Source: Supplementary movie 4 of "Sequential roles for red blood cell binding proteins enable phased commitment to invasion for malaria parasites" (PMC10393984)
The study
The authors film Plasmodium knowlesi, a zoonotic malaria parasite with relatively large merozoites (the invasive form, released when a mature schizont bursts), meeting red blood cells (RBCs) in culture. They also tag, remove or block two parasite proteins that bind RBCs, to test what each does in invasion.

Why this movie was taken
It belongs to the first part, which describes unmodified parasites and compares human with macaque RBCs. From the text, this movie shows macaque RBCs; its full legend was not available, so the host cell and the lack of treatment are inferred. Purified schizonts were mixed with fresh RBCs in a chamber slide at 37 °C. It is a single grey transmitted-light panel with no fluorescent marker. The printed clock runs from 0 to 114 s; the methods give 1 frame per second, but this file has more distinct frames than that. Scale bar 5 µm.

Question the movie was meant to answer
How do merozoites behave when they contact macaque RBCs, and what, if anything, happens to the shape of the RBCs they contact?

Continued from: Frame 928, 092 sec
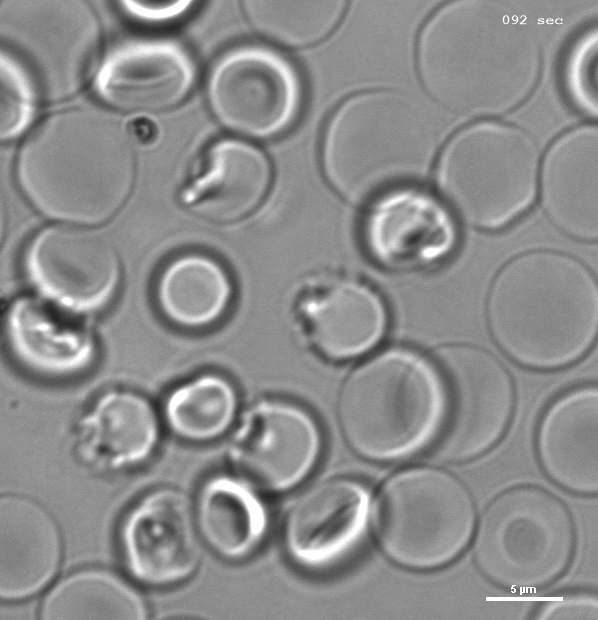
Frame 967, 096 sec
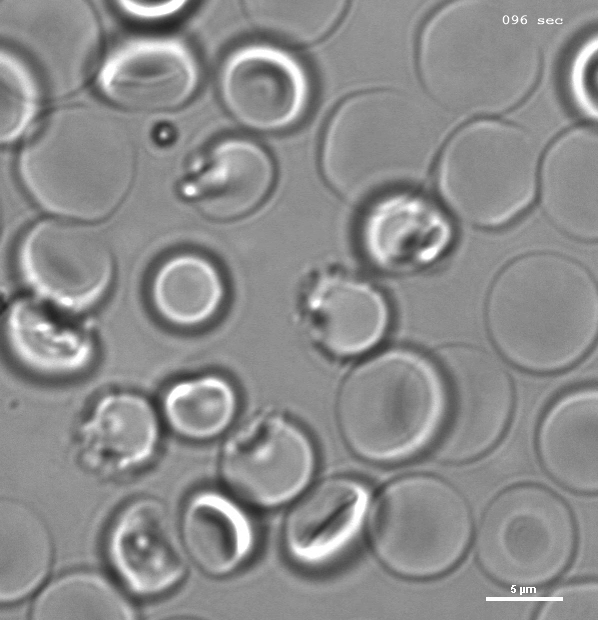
Traction on the round pale RBC is probably easing while the parasite stays attached. Its angular notch softens and partly fills, mostly after 95 s, leaving a compact bright body about 1 µm wide at the rim with a second small body beside it. The rod-like end could have shortened by merozoite contraction, tilt or unfolding of membrane; it remains at the edge, so I cannot call it entry.

The pale RBC below also recoils: its flattened flank rounds out within about 2 s as the cell turns slightly, but a dark slit with a beaded outer lip persists. Bulk membrane elasticity is therefore preserved while the contact site stays locally altered. Beading on all three RBCs remains largely one-sided. That does not rule out early echinocytosis: in another film of this study an RBC with a merozoite at its rim grew the same kind of fringe first on that side and later over more of its surface. Vesicles or parasite bodies remain plausible.

The residual body keeps drifting unattached. The thick RBC returns to a crescent, perhaps by tilting, and the schizont turns slightly but stays intact.

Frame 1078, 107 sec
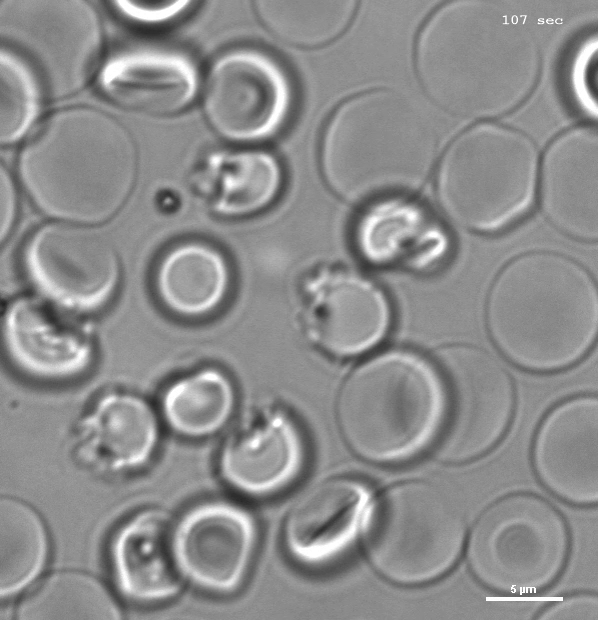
The round pale RBC is now going through what looks like the same change as the three beaded cells. A bright spindle about 1.5 µm long appears just inside the attachment site by 98 s. It could be a merozoite entering, or the edge of the old crease. The two rim bodies then fade into a knobbly fringe as that flank flattens, and the RBC becomes smaller, with a thicker bright rim. Traction easing was therefore only a brief phase.

A fringe forming where the parasite bodies sat, as the host contracts, makes a host membrane response likely: early echinocytosis or local blebbing. It remains one-sided, and entry into this cell is still unproven.

The pale RBC below also becomes more compact, mainly at 100-102 s, with a brighter rim and a persistent slit. This suggests rounding or volume loss, although tilt could contribute.

The residual body nearly reaches the new fringe at 105 s, then moves away without visibly pulling it. The thick RBC opens to a ring with one pointed end; the schizont stays intact.

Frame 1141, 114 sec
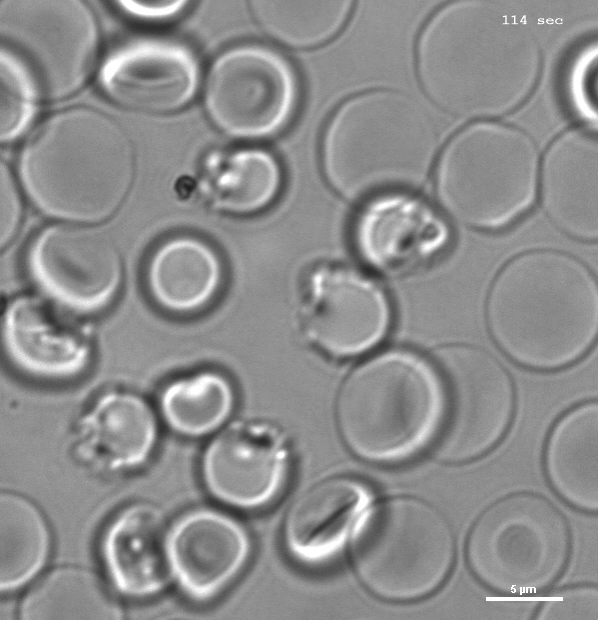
The contacted RBCs have mostly moved from rapid buckling to persistent, local surface change. Two of the beaded cells barely alter, and the fringe on the round pale RBC also persists. Such stability fits altered host membrane or shed vesicles better than gliding merozoites. The beading stays one-sided, so full echinocytosis is not shown.

The small RBC between two beaded cells dents from about 109 s and is heart-shaped by 114 s. No parasite is resolved at the notch, so hidden pulling, a host response or tilt could explain it.

The pale RBC broadens by 110 s, thickens on one side at 112-113 s, then broadens again, while its inner streak alternates with a compact spot. Rocking is likely, which weakens my reading of volume loss. Its beaded lip still arches over a dark cleft.

The residual body reaches the fringe without bending the membrane. The former hourglass RBC, the probable site of entry, stays small, round and thick-rimmed at about 4.4 µm. The schizont stays intact. The movie ends having shown strong, often reversible RBC deformation and one probable entry, none of it confirmed with a marker.

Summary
*P. knowlesi* leaves its old host by bursting it, and merozoites must then grip and enter a new RBC. The rounded schizont ruptured within 1 s, and nearby RBCs buckled from about 8 s. Rod-like merozoites appeared beside folding cells, and one travelled about 6 µm around a rim in roughly 2 s (28-31 s). Motor-driven traction on a soft, spectrin-backed membrane probably explains this. Folding was elastic: the pale RBC curled almost shut at 41-43 s and was nearly round by 46 s, and most hosts had relaxed by 53 s. A probably free rod then engaged another RBC, which crumpled by 56 s. One rod probably entered its host: it stood 2 µm outside the rim until 60 s, 1.2 µm at 70 s and 0.4 µm at 76 s, with a rounded body appearing inside from 71 s, and was gone by 84 s. Beaded fringes appeared on one contacted RBC at about 30 s and on others after about 80 s, persisting to 114 s. The second schizont rounded at about 31 s but never burst.

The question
The movie answers this partly. Merozoites look elongated (53 s), move over the surface, pause, sometimes stay attached at one place, probably change hosts and in one case probably enter. Contacted RBCs deform strongly, repeatedly and at first reversibly (9-23, 31, 38-46, 56 s), then show local pockets and beading (84, 114 s), while most untouched neighbours stay smooth. The drifting residual body touched several RBCs without bending them when it could be seen alone. Those contrasts tie deformation to merozoites, although some RBCs were misshapen at 0 s and hidden parasites prevent matching every fold to one merozoite. Gliding as the cause is inferred. Without a parasite or membrane marker the movie cannot identify the apical end or confirm entry, and it cannot show whether human RBCs respond differently.

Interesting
Beading stays one-sided, near contact sites (84, 114 s). It is probably early echinocytosis: in another film of this study a fringe began on the side where a merozoite sat and later spread. Local skeletal damage or shed vesicles remain possible. In *P. falciparum*, echinocytosis also follows attachment when entry is blocked (PMC8206130), so beading does not prove entry. One such RBC was already notched at 0 s and beaded by 31 s, so its contact may predate the movie. Membrane dye, calcium imaging and longer filming would test it.

Some contacted RBCs shrink in outline while an untouched neighbour stays at 7.9 µm: the round pale one goes from about 7 µm at 70 s to 6 µm at 84 s and under 5 µm at 114 s, and the host of the probable entry from 5.2 µm at 53 s to 4.4 µm at 86 s, both with thicker rims. Sphering, membrane loss to a vacuole or volume loss could do this; I am moderately confident it is not tilt alone. Three-dimensional or quantitative phase imaging would separate these.

A strand nearly joined two RBCs at 43-46 s, and one cell's beak retracted as it faded. An adhesive tether from a merozoite or pulled host membrane is plausible, at low confidence. Separate parasite and RBC membrane labels, with adhesin knockouts, would show its origin.

